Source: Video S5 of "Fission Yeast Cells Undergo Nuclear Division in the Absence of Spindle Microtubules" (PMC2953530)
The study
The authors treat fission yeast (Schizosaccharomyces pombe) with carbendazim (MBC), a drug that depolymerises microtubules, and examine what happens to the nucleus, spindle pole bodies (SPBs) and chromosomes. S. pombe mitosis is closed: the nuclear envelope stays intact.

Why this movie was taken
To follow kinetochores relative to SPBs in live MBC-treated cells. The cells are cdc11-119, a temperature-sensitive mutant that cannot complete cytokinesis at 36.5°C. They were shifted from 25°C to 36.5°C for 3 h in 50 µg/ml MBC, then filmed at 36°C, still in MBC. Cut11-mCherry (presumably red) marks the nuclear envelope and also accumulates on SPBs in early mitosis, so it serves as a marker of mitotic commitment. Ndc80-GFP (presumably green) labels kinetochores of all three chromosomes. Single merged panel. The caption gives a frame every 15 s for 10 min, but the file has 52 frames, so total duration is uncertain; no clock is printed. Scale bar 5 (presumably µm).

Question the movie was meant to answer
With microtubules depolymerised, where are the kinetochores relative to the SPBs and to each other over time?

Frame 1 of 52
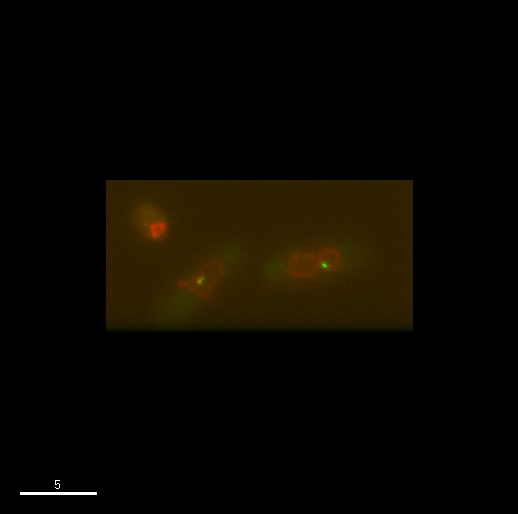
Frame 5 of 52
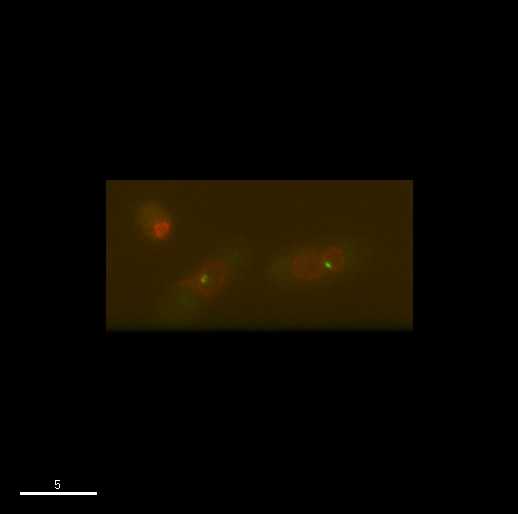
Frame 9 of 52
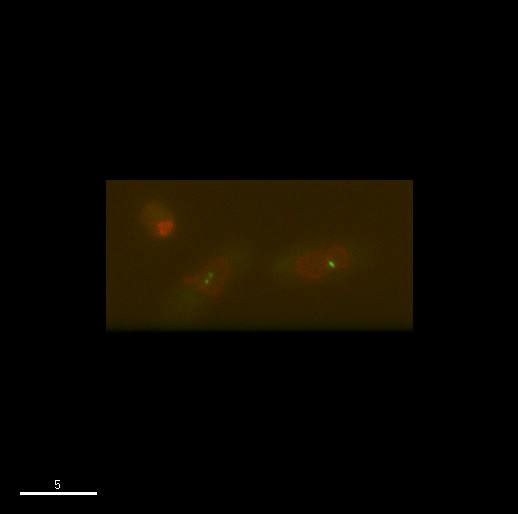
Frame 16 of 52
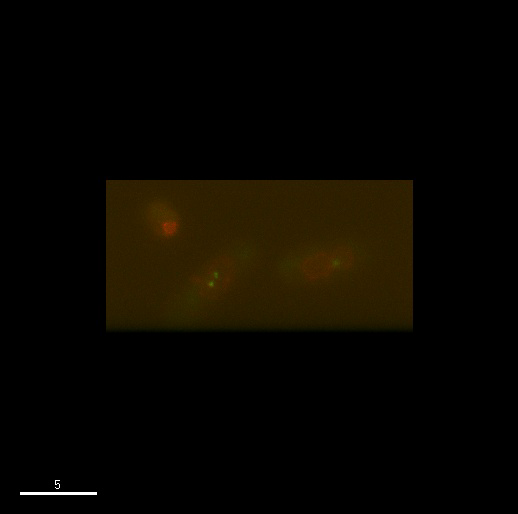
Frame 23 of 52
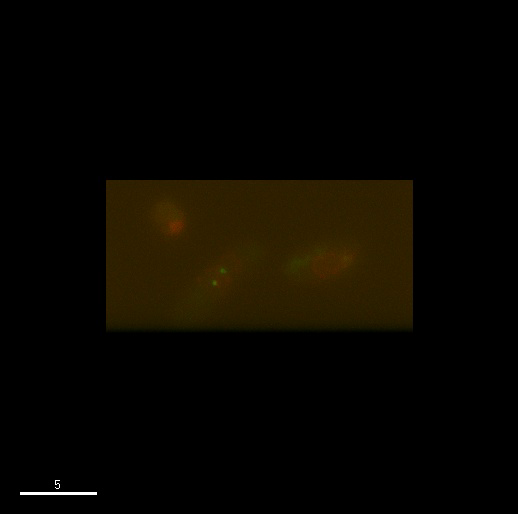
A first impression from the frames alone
Two-lobed nucleus with a single kinetochore cluster at the junction: possible spindle-independent nuclear division. Seen: Cut11 outlines two unequal, touching lobes, with one tight Ndc80 cluster at their junction and no rod-like array or second kinetochore group. Known: closed mitosis normally makes two lobes by spindle elongation, with kinetochores at the far poles and not at the neck. Inference: the envelope may constrict without a spindle, perhaps near the tethered SPB and centromeres, which would risk putting all centromeres in one daughter. The lobes are present from the first frame and are never seen to form or part, so drug- or heat-induced deformation, or two overlapping nuclei, remain possible.

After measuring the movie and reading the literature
Yeast nucleus pinched in two without a spindle
In one drug-treated yeast cell the nucleus looks like two touching unequal lobes with its only visible kinetochore spot beside the pinch, a shape expected from the spindle-free nuclear division that the source paper reports, although this one cell is never seen to divide.

What speaks against the idea comes first. Nuclear division is not seen in this cell. The two lobes are there from frame 1, the waist does not deepen, and it is absent in 11 of 11 later frames measured. The tests that would settle it, a z-stack, lobe continuity, DNA in each lobe, an SPB marker and G2-blocked cells in MBC, cannot be run on this file.

The observation itself holds, in one cell. The right-hand nucleus has a shallow waist, 0.82-0.92 of the smaller lobe, in 16 of 16 frames from 1 to 16; in frame 1 it is 1.36 µm between lobes of 1.82 and 1.75 µm. Its depth depends on threshold. The same measure gives no waist in the round starting nucleus of Video S2 and 0.63 at its end, so the measure works, and S5's waist is much shallower than a finished division. One kinetochore spot, 0.22 by 0.34 µm, lies on the lower flank beside the waist. No second spot is visible, but one could be out of focus: the spot's summed signal falls from 1.2 to 0.62 times the left cell's, so brightness cannot exclude it. The waist disappears as the spot blurs, so relaxation, rotation and a change of plane cannot be separated.

The likeliest biology is the paper's own result. Its title is nuclear division without spindle microtubules. S2, in the same mutant and drug, goes from round to two-lobed (1 of 1 cell), and Fig 3C shows touching unequal Cut11 lobes. The DMSO control S1 divides by a spindle, and with latrunculin isolated nuclei are compact, though one touching pair persists. Table 1 gives two or more nuclear masses in 42% of MBC cells and chromosome I centromeres reaching different masses in 73%; uneven inheritance was therefore already counted.

What the paper leaves out is this cell. Fig 5D matches the left cell, with its bright Cut11 spot and parting kinetochores. Fig 7 places centromeres in separate lobes. A single cluster beside a constriction would be a new detail only if truly undivided and if the nucleus went on to divide; neither is shown, and no other movie can test it, as S4 has no envelope marker.

So the observation is confirmed in one cell. The reading as spindle-independent division is partly supported, through S2 and the paper rather than through this cell. Guidance of the constriction by SPB or centromeres is untested. The finding is ordinary: the phenomenon is the source paper's title.

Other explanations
1. A ruffle or lobe that relaxes rather than divides (about 20%). For: waist does not deepen in frames 1-16 and is absent in frames 17-24 and 50-52; ruffling is usual in MBC. Against: the loss coincides with defocus, so rotation or change of plane fits as well. 2. Two nuclei touching or overlapping in projection (about 15%). For: about 6% binucleates at the start (Fig 6A); a touching pair in S7 neither joins nor parts. Against: only one Ndc80 spot is visible, but another could be out of focus. 3. Pure imaging artefact (about 5%): threshold-dependent depth, but the shape recurs in 16 frames and moves with the drift. For the single spot: a second kinetochore group out of plane (about 30%); the brightness comparison does not exclude it. The elongated spot could also be two unresolved sister sets.

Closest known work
PMC2953530 (opened): same mutant, drug, phenomenon and movie; what is left over is only the single spot beside the waist in one cell. PMC2953529 (opened): synopsis of the same result. PMC7814194 (opened for keywords only, no match; otherwise abstract): actin-dependent nuclear displacement in mitotic-arrest mutants, not nuclear fission. PMC1993828 and PMC4813296 (abstracts only, not opened): envelope shape and expansion in S. pombe closed mitosis. Searches: checks.

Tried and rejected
First crop missed the cells because it used thumbnail coordinates; its values, including the frame-difference check, were taken over the wrong window and are not used. 'Waist in every frame sampled' on a fixed axis was too strong because frame 12 was weak; replaced by the refitted-axis test. Outline solidity was rejected as a test: 0.906-0.944 in frames 1-16 but 0.90-0.945 afterwards too. Summed green as a kinetochore count was rejected (ratio 1.2 falls to 0.62). Cut11 at the spot cannot stage the cell. Spot travel at frames 15-18 was not accepted because of defocus. Tracking after frame 23 was abandoned (peak jumps to background).

